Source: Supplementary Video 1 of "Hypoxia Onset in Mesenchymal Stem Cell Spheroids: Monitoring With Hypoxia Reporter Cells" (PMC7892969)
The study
The authors use human adipose tissue-derived mesenchymal stem cells carrying a genetic hypoxia reporter to test how cell number and spheroid fabrication method affect oxygen conditions in cell aggregates.

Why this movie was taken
It follows spheroid formation in an ultra-low attachment 96-well plate (150 µl medium per well, 37°C, 5% CO2 culture conditions). The reporter (HRE-dUnaG) makes the fluorescent protein UnaG when HIF-1α is stabilised under low oxygen; it was recorded in the GFP channel, alongside bright field, with a 4x objective. Images were taken every 10 min for 24 h. Labels give the cells seeded per spheroid: "1x104" (1 × 10^4) in the first frame and "30x104" (30 × 10^4) in the last. The study also used 3, 7.5 and 15 × 10^4; the movie probably shows the sizes one after another, with the red clock (h:min:s) restarting, but this is not stated. The scale bar label is too small to read reliably.

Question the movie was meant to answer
How do the seeded cells behave over 24 h, and does reporter fluorescence appear, when, and does this vary with cell number?

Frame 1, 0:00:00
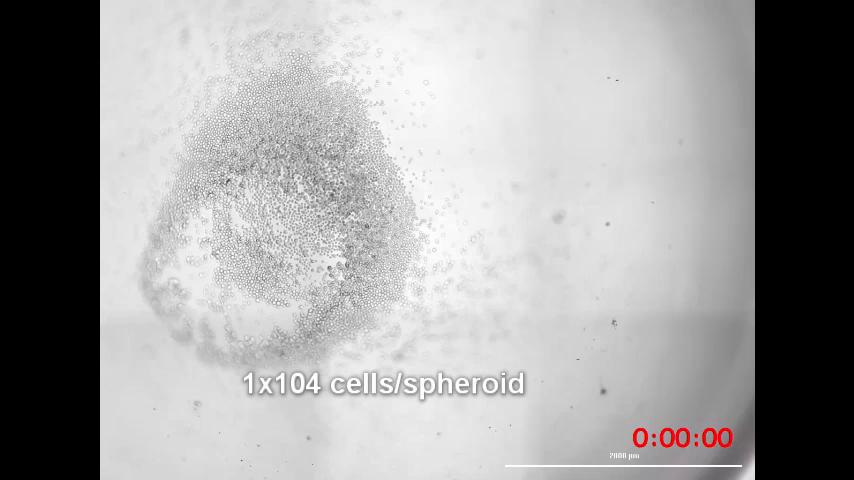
The system is a population of human adipose-derived mesenchymal stem cells, which normally spread on a substrate and pull on it through integrins. The ultra-low attachment well denies them that grip, so they must hold on to one another. In other mesenchymal aggregates, integrins bridged by matrix, together with cadherins, link the cells, and actomyosin contraction then compacts them. Packing sets up an oxygen contest: oxygen diffuses in through the medium while every cell respires. When oxygen is ample, prolyl hydroxylases mark HIF-1α for destruction; when it falls, HIF-1α persists and drives UnaG from the hypoxia response elements. UnaG fluoresces by binding bilirubin and, unlike GFP, needs no oxygen to mature, so it can report genuine hypoxia. The experiment asks whether, and when, cell number tips the balance.

At time zero, with 1 × 10^4 cells, there is no spheroid yet. The cells are round and individually resolvable, as expected after detachment, and lie in a loose, off-centre patch with open gaps and scattered outliers. Darker regions are probably where cells overlap in more than one layer; blurred cells probably sit at another height. No reporter signal is visible, which fits a thin, well-supplied layer, though UnaG would also need time to accumulate.

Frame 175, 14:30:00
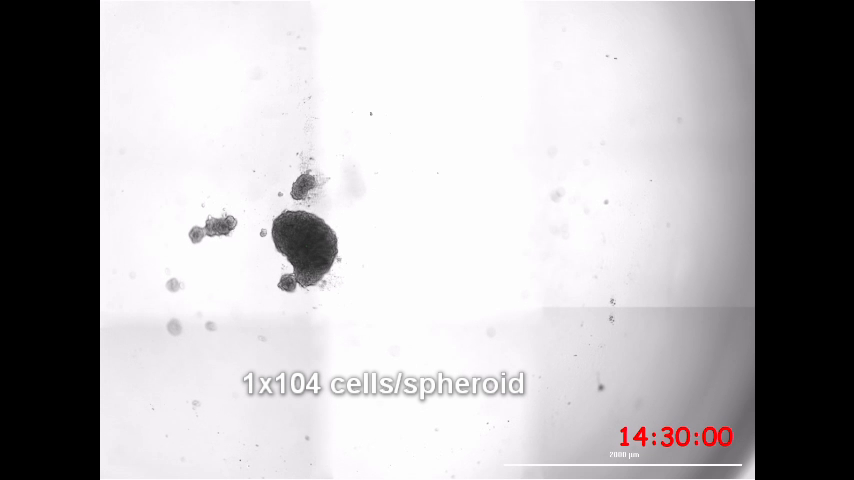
The cells have pulled themselves from a loose layer into one compact, still bean-shaped body, in a fast phase and a slow one. Within the first 2.5 hours the sheet condensed into a crescent along its densest arc. Where cells were sparse, contraction apparently outran the connections, leaving a separate strip and many small clusters. That speed suggests that adhesion and actomyosin pulling, rather than division, did the work.

By 4:50 the strip had joined the crescent, which then thickened, shortened and rounded over about ten hours. This resembles a viscous drop under surface tension: cells exchange neighbours and cortical tension minimises exposed surface. The darker body and smooth margin fit a thicker, tightly bound tissue. Satellites also merge with one another, and one now touches the main body; others remain out of reach.

Nearly all cells stay without UnaG despite this packing, so oxygen probably still reaches most of these 1 × 10^4 cells, although reporter below detection is possible. The exception is one cell-sized point near the centre of the body, which appears by about 11:00, is brightest around 12:00 and is faint again by 14:30. It could be a single hypoxic cell in the best-packed region, or an autofluorescent one that moves through focus.

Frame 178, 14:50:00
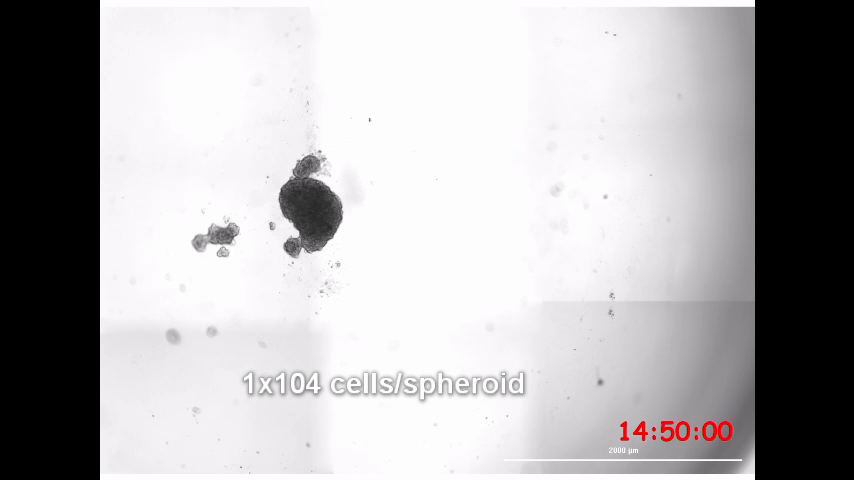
The spheroid has been carried across the well as a unit, bringing it up against the satellite that lay just out of reach. In 20 minutes it moved by a large fraction of its own length, leaving behind the debris beside its lower end, while its bean shape barely changed. Mesenchymal cells crawl far more slowly, so this is probably passive drift from a medium current or plate movement. It also shows that the aggregate is not firmly anchored to the low-attachment surface.

The small lower satellite travelled with it, evidence that their contact already bears load, probably through adhesion. The upper satellite also shifted and now touches the body; whether it has bonded is not yet clear. Chance encounters like this can bring in clusters that contraction alone cannot reach.

No UnaG response spreads through the tissue. The single faint point in the centre is carried along with the body, so it lies within or on the aggregate and not on the well.

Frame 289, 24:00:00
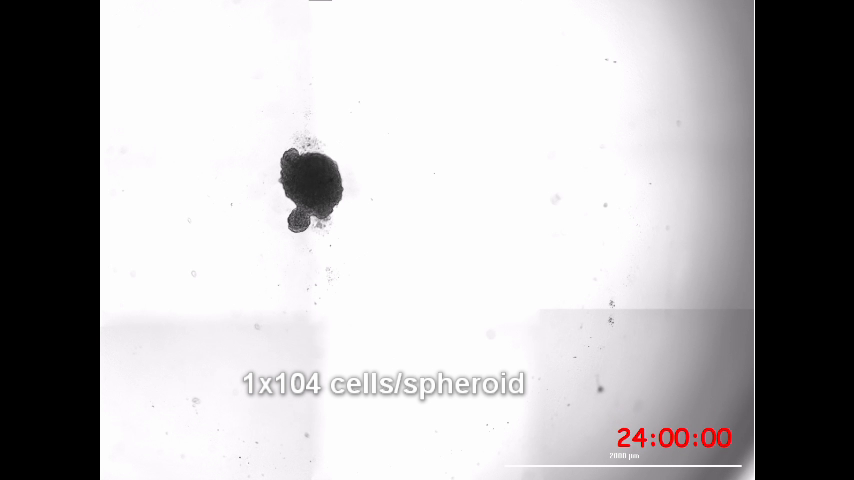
The spheroid has gathered in its remaining large satellites and is now remodelling them into one tissue. By 16:20 the upper cluster was flattening against the body, while the lower one began filling the bean's notch. The outlying cluster drew closer and by 19:20 was joined by a narrow neck. Thin protrusions may have pulled it in, but drift could also have carried it.

By 21:00 all three lobes had shifted around the body in the same direction, keeping roughly their order. The aggregate therefore probably turned as a unit, which answers the earlier doubt: the upper satellite had bonded. By 24:00 the outermost lobe is rounder and its neck shorter and broader, as expected when adhesion and cortical tension pull cells into a shared mass. Two lobes still protrude, so fusion is slower than capture.

UnaG shows no clear rise after many hours of compaction, making reporter delay a weaker explanation. At 1 × 10^4 cells, oxygen supply probably still meets demand, perhaps helped by the cells' modest respiration; weak hypoxia could remain undetected.

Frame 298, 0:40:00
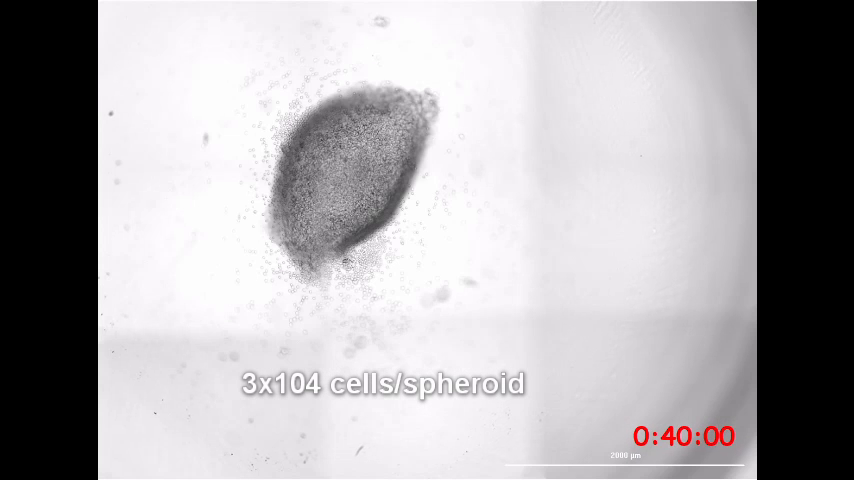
A new population, three times larger, is now contracting as one connected sheet within its first 40 minutes. At 0:10 the 3 × 10^4 cells form a broad, nearly continuous disc; by 0:20 its edge has drawn in, and by 0:40 it covers less than half its starting area and has become almond-shaped. Single cells stay scattered around it, probably because they never bonded firmly; a medium current should have swept them along, so cell-to-cell pulling is more likely.

The sheet's rim has become dark and thick, most sharply along one taut side, which suggests that the edge is piling up or curling inward where no neighbours pull back. Uneven attachments probably explain the elongated shape. Denser seeding gives more continuous contacts, so small actomyosin pulls can add up across the whole sheet, unlike the fragmented 1 × 10^4 layer.

No UnaG signal is visible, but 40 minutes is too early to judge the reporter's response.

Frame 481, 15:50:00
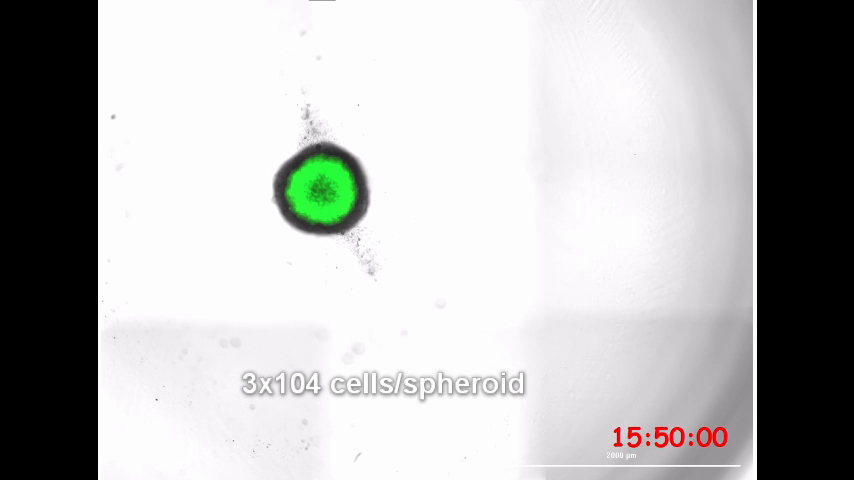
The 3 × 10^4 cells have closed into one near-round spheroid, and its interior has become hypoxic enough to switch on UnaG. Contraction came first: by 3:10 the sheet was a compact oval with a thinner centre, and by 5:40 an opaque disc that later shrank only slightly, leaving unincorporated material as two trails.

UnaG is absent at 5:40, first appears about 6:40 as scattered cells in a ring beneath the surface, joins into a continuous ring by about 8:00, then brightens and fills inward. The lag probably combines oxygen drawdown with HIF-1α-driven expression. The dark outer rim, roughly 100 µm thick, fits cells that receive oxygen first and keep degrading HIF-1α.

The dimmer centre is ambiguous: severe oxygen or nutrient shortage may slow protein synthesis there, or dense tissue may block light. Its later filling argues against an entirely dead core, although glow from overlying cells could contribute.

The same reporter stayed nearly silent at 1 × 10^4, supporting adequate oxygen there rather than reporter delay.

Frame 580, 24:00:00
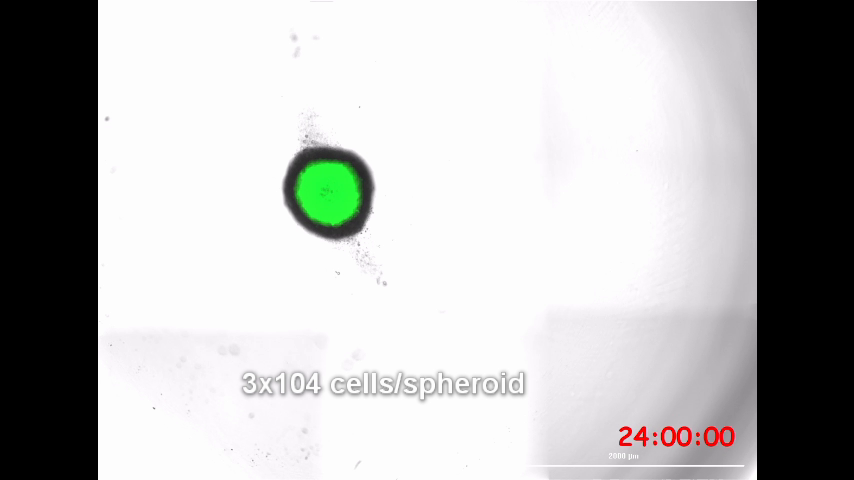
The 3 × 10^4 spheroid has settled into a nearly steady oxygen pattern: a reporter-dark rim encloses an interior where the HIF-1α response has spread into the centre. The dim core fills mostly between 15:50 and about 20:10, then only a few dark specks remain. This weakens the idea of a lasting, oxygen-starved dead core. Central cells probably accumulated UnaG later, although brighter cells above or below could mask a weak core, and the clipped display hides any further rise.

The UnaG zone does not spread outward. The dark rim stays roughly 100 µm thick while the spheroid shrinks only slightly, so diffusion into the outer cells probably balances respiration. Persistent signal alone cannot prove hypoxia at every moment, because UnaG already made may linger.

Compaction is almost complete, yet the two trails remain outside, probably as debris or poorly adherent cells. Tripling cell number has thus shifted the aggregate from near silence to a sustained hypoxia response.

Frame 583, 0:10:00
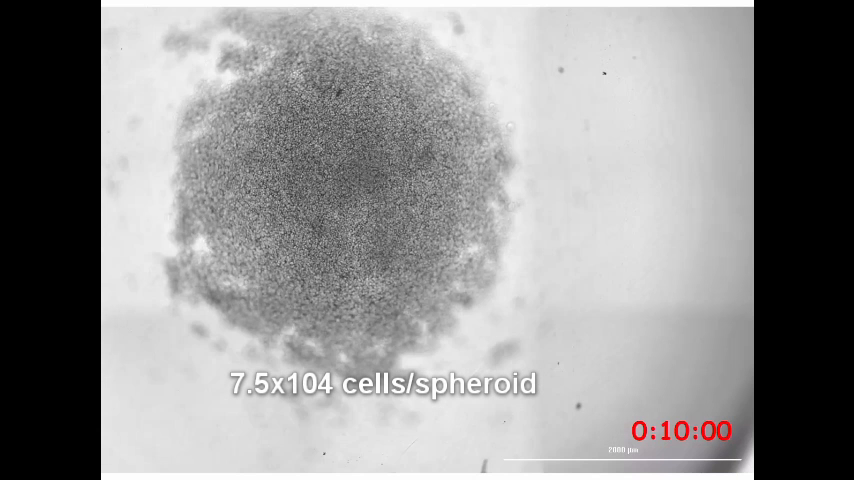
A fresh population of 7.5 × 10^4 cells has just settled, so this is the starting state of another spheroid and not a change in the previous one. The cells are still round and grainy, but they already form a nearly continuous disc. If the bar is 2000 µm, the disc is nearly 3 mm wide; rounded cells of typical size, 15–20 µm, would need roughly two to four layers to fit. The darker middle supports stacking there, probably because cells slide toward the well's lowest point.

The margin is ragged, with small gaps and detached clumps, so cells there have fewer neighbours to hold. Its blur suggests that some lie higher on a curved well bottom. Contraction cannot be judged from this single early state.

No UnaG signal is visible, as expected before oxygen drawdown and reporter synthesis. With 2.5 times more cells than before sharing the same medium, total oxygen demand should be higher, so hypoxia could arise sooner or extend farther outward.

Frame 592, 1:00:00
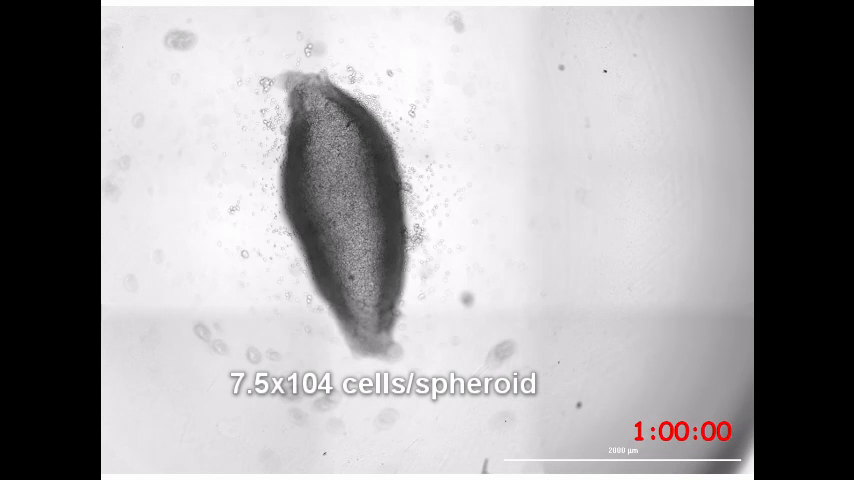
The 7.5 × 10^4 sheet is closing sideways, probably by rolling up from its edges. By 0:30 the disc had drawn in and its margin had begun to thicken; from then to 1:00 it more than halved in width, from roughly 2.2 to 1 mm, yet kept its length near 2.4 mm. Two dark marks carried along its long axis hardly approached each other, and the central cells stayed individually visible while both flanks became broad, opaque bands.

This supports curling over uniform shrinkage, weakening my earlier picture of pulls adding up across the whole sheet, although piling up at the edge remains possible. In suspended epithelial sheets, uneven myosin tension between the two faces curls free edges; something similar may act here. Once rolled, the flanks probably resist shortening, which could explain the spindle seen at 3 × 10^4 too.

Unbonded single cells were left behind around the flanks. UnaG is not visible yet, as expected this early.

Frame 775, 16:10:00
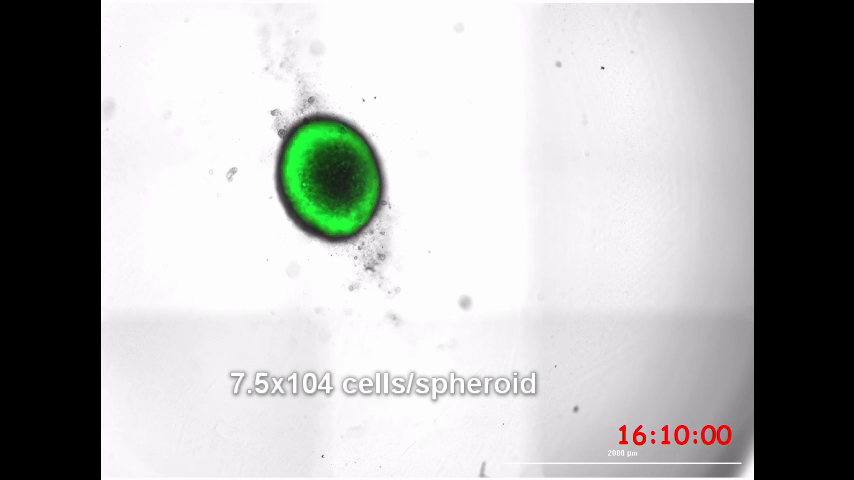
The 7.5 × 10^4 cells have closed into one thick spheroid, and low oxygen has switched on UnaG beneath its surface. By 3:30 the spindle had shortened from about 2.4 to 1.6 mm while widening, so the flanks I thought resisted shortening did so only briefly; tissue tension then rounded them. The thin centre closed by 6:00, and later shrinkage was slow, leaving trails of loose cells or debris near the former tips.

UnaG is absent at 6:00, shows as a faint arc by about 7:00 and forms a ring by 8:00, close to the 3 × 10^4 timing. Something shared therefore probably sets onset: the time needed to make detectable UnaG, or the hours both sheets take to close into thick tissue. The ring then brightens and spreads inward, while the dark rim thins only modestly, from roughly 110 to 90 µm on average, consistent with hypoxia reaching slightly nearer the surface.

The core remains dark, with scattered reporting cells. Near-anoxia, nutrient shortage or poor bilirubin penetration may limit UnaG there, or overlying tissue may hide it; cell death is not shown.

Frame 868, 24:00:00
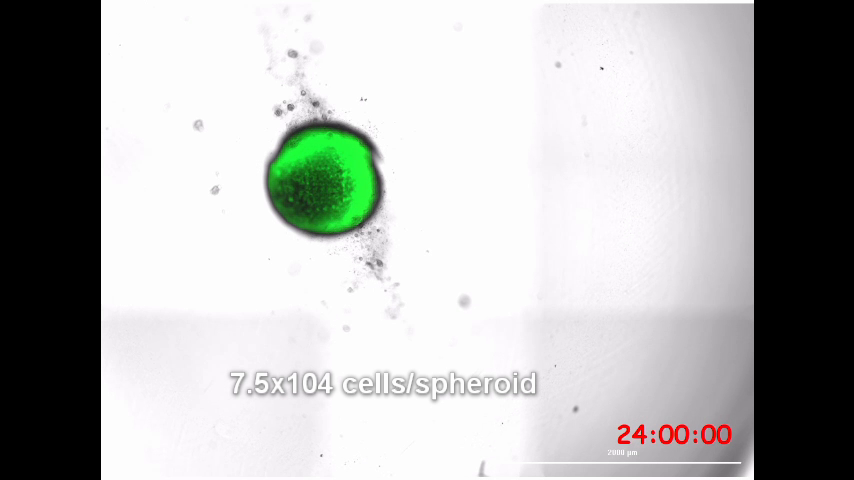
Up to 22:40 the spheroid holds a nearly steady hypoxia pattern while its tension slowly rounds it: a thin reporter-dark rim, a strong UnaG zone beneath it, and a dim centre that, unlike at 3 × 10^4, does not fill in. The doubled outline at 18:40 is a tile-joining fault, not a division.

Between 22:40 and about 22:50 the dim region jumps from the centre to one margin, and by 23:20 it shifts again, while the loose cells and trails stay almost in place. Cells could hardly rearrange, or make and lose UnaG, within ten minutes or so, so the aggregate very probably rolled as a unit. A joining fault distorts the notched outline afterward but not the position of the dim region.

This weakens my earlier reading of a dark central core, because a centred core should stay centred from any angle. The UnaG-poor cells may instead lie toward one face, perhaps because oxygen, nutrients or bilirubin reach the two faces unequally. Whether they are better oxygenated or too starved to make UnaG cannot be told here.

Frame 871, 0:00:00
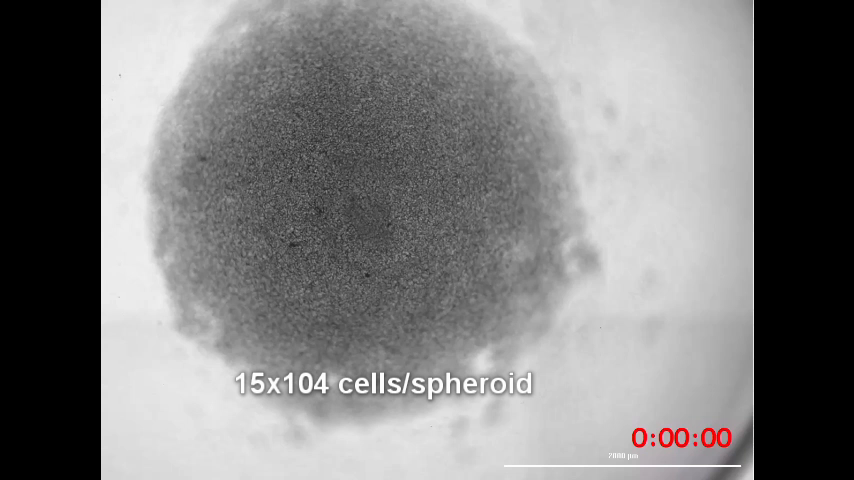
A new population of 15 × 10^4 cells has settled as a broad, stacked disc, so the absence of UnaG here marks a fresh start, not the loss of the previous spheroid's hypoxia response. The disc is about 3.6 mm wide, against nearly 3 mm at 7.5 × 10^4. Doubling the cells has thus added only about 1.4-fold area, so the layer is probably also thicker, perhaps three to six rounded cells deep. The even, gap-free grain across the middle means that most cells already have neighbours to bind, while frayed patches and loose clumps persist only at the edge.

Oxygen may now be limited in two places: within the tissue and in the still medium above it. Using typical respiration rates for these cells, this many could consume oxygen about as fast as it diffuses through 150 µl, so hypoxia might begin before compaction. If UnaG still appears near 7 hours, a shared delay, such as reporter synthesis or sheet closure, would again be the likelier limit on onset.

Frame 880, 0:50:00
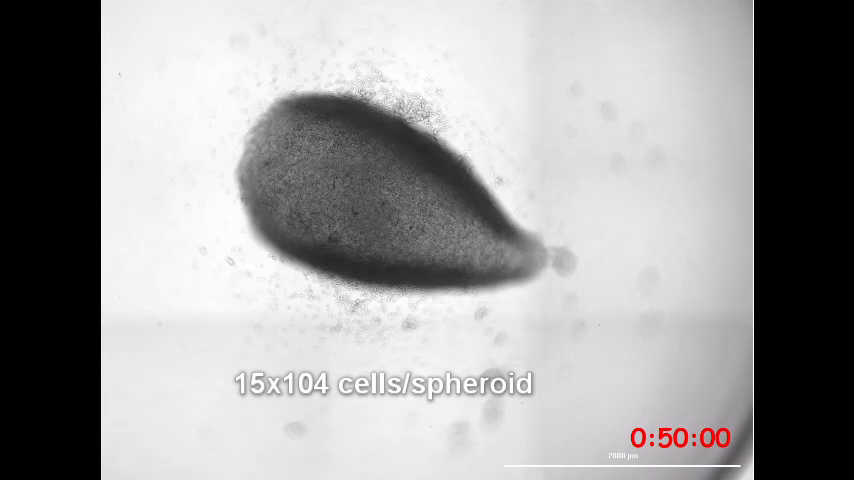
The 15 × 10^4 cells are already acting as one contractile tissue that draws in its rim and probably rolls up along two flanks. By 0:20 the disc had narrowed from about 3.6 to 2.8 mm, with fixed dark marks in the centre moving only about 12% closer. The middle therefore contracts too, but less than the edge retreats. From 0:30 to 0:50 the sheet narrowed strongly while keeping most of its length. The marks still barely converged, and the lower flank covered one of them, which favours curling over uniform shrinkage.

The pointed end is tethered to a clump by a thin neck, which lengthened as the edge withdrew, then shortened as the clump was pulled in; cell adhesion there probably carries tension. Other outlying clumps stayed put, arguing against a medium current, and single cells were left beside the flanks.

UnaG is not visible. Oxygen may already be falling, but reporter synthesis would lag, so the question of early hypoxia remains open.

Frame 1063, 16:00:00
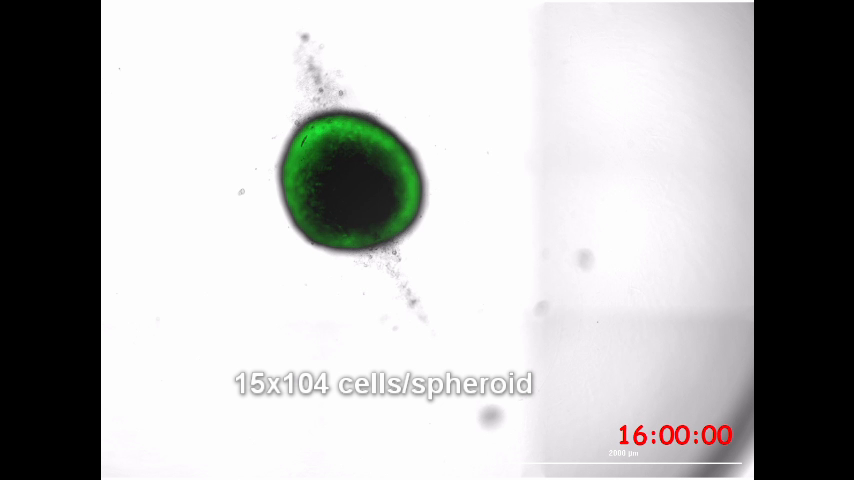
The 15 × 10^4 cells have closed into one thick spheroid about 1.2 mm wide, with hypoxia signalling beneath the surface. Contraction again came first: by 3:20 the 2.6 mm teardrop was a 1.7 mm oval, and by 5:50 only a small thin window remained.

UnaG is absent at 5:50, shows as faint arcs between about 6:50 and 7:20 and forms a ring by 8:20. Onset thus falls within roughly half an hour of that at 3 and 7.5 × 10^4, so a shared delay, either reporter synthesis or the time to become thick, probably limits it more than total oxygen demand. The ring later deepens inward to roughly 300 µm, while the reporter-dark rim thins.

Between 10:20 and 10:30 the body abruptly becomes D-shaped and its previously ringed flank goes dark. Outline and UnaG could hardly change together that fast in place, so the aggregate probably tipped, with UnaG-poor cells at its pointed side. This supports an uneven distribution between faces. By 16:00 that side has rounded and the ring is complete, through further turning, new UnaG, or both. The dark centre remains ambiguous: starvation or light-blocking tissue could explain it.

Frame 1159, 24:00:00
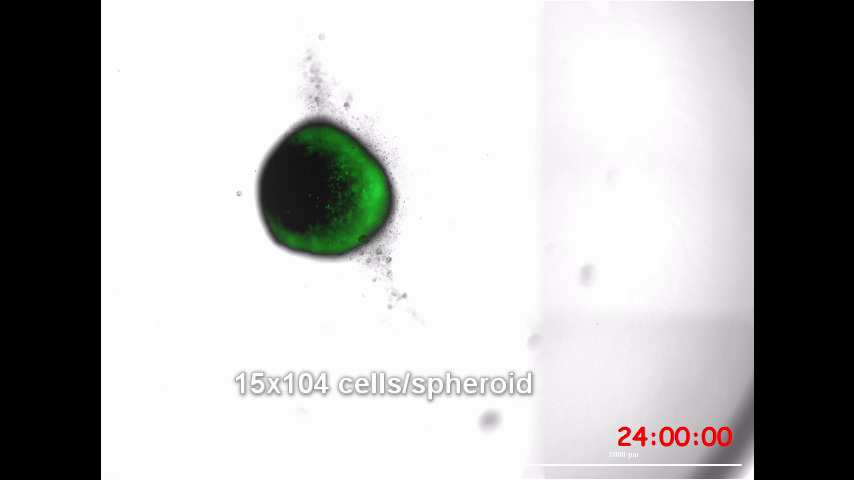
The spheroid keeps hypoxia signalling to the end but changes the side it shows, first by smaller turns and finally by larger ones. Width falls only slightly, to about 1.2 mm, so compaction is nearly over. At 17:20 the body is briefly D-shaped again, with UnaG brightest on the opposite flank; from 18:50 to 22:50 the view is steadier, with the dark zone biased to one side. Between about 17:00 and 22:00 the visible UnaG area shrinks by about a fifth while the body shrinks by about 6%, so the dark zone gains ground, through slow turning or genuine loss of reporter.

Between 23:20 and 23:30 the dark zone sweeps to one margin, and by 24:00 it lies at another while the opposite flank brightens and the body moves nearly 0.2 mm, uncovering fine debris or loose cells. Coordinated UnaG loss and synthesis in such quick steps is unlikely, so the spheroid probably tipped as a unit, perhaps jolted by the plate, as at 7.5 × 10^4.

This strengthens an off-centre UnaG-poor region over a central core, and favours turning to explain the earlier ring closure. Scattered reporting cells border it, yet it never fills as at 3 × 10^4. Severe starvation, limited bilirubin or better oxygenation remain possible; cell death is not shown.

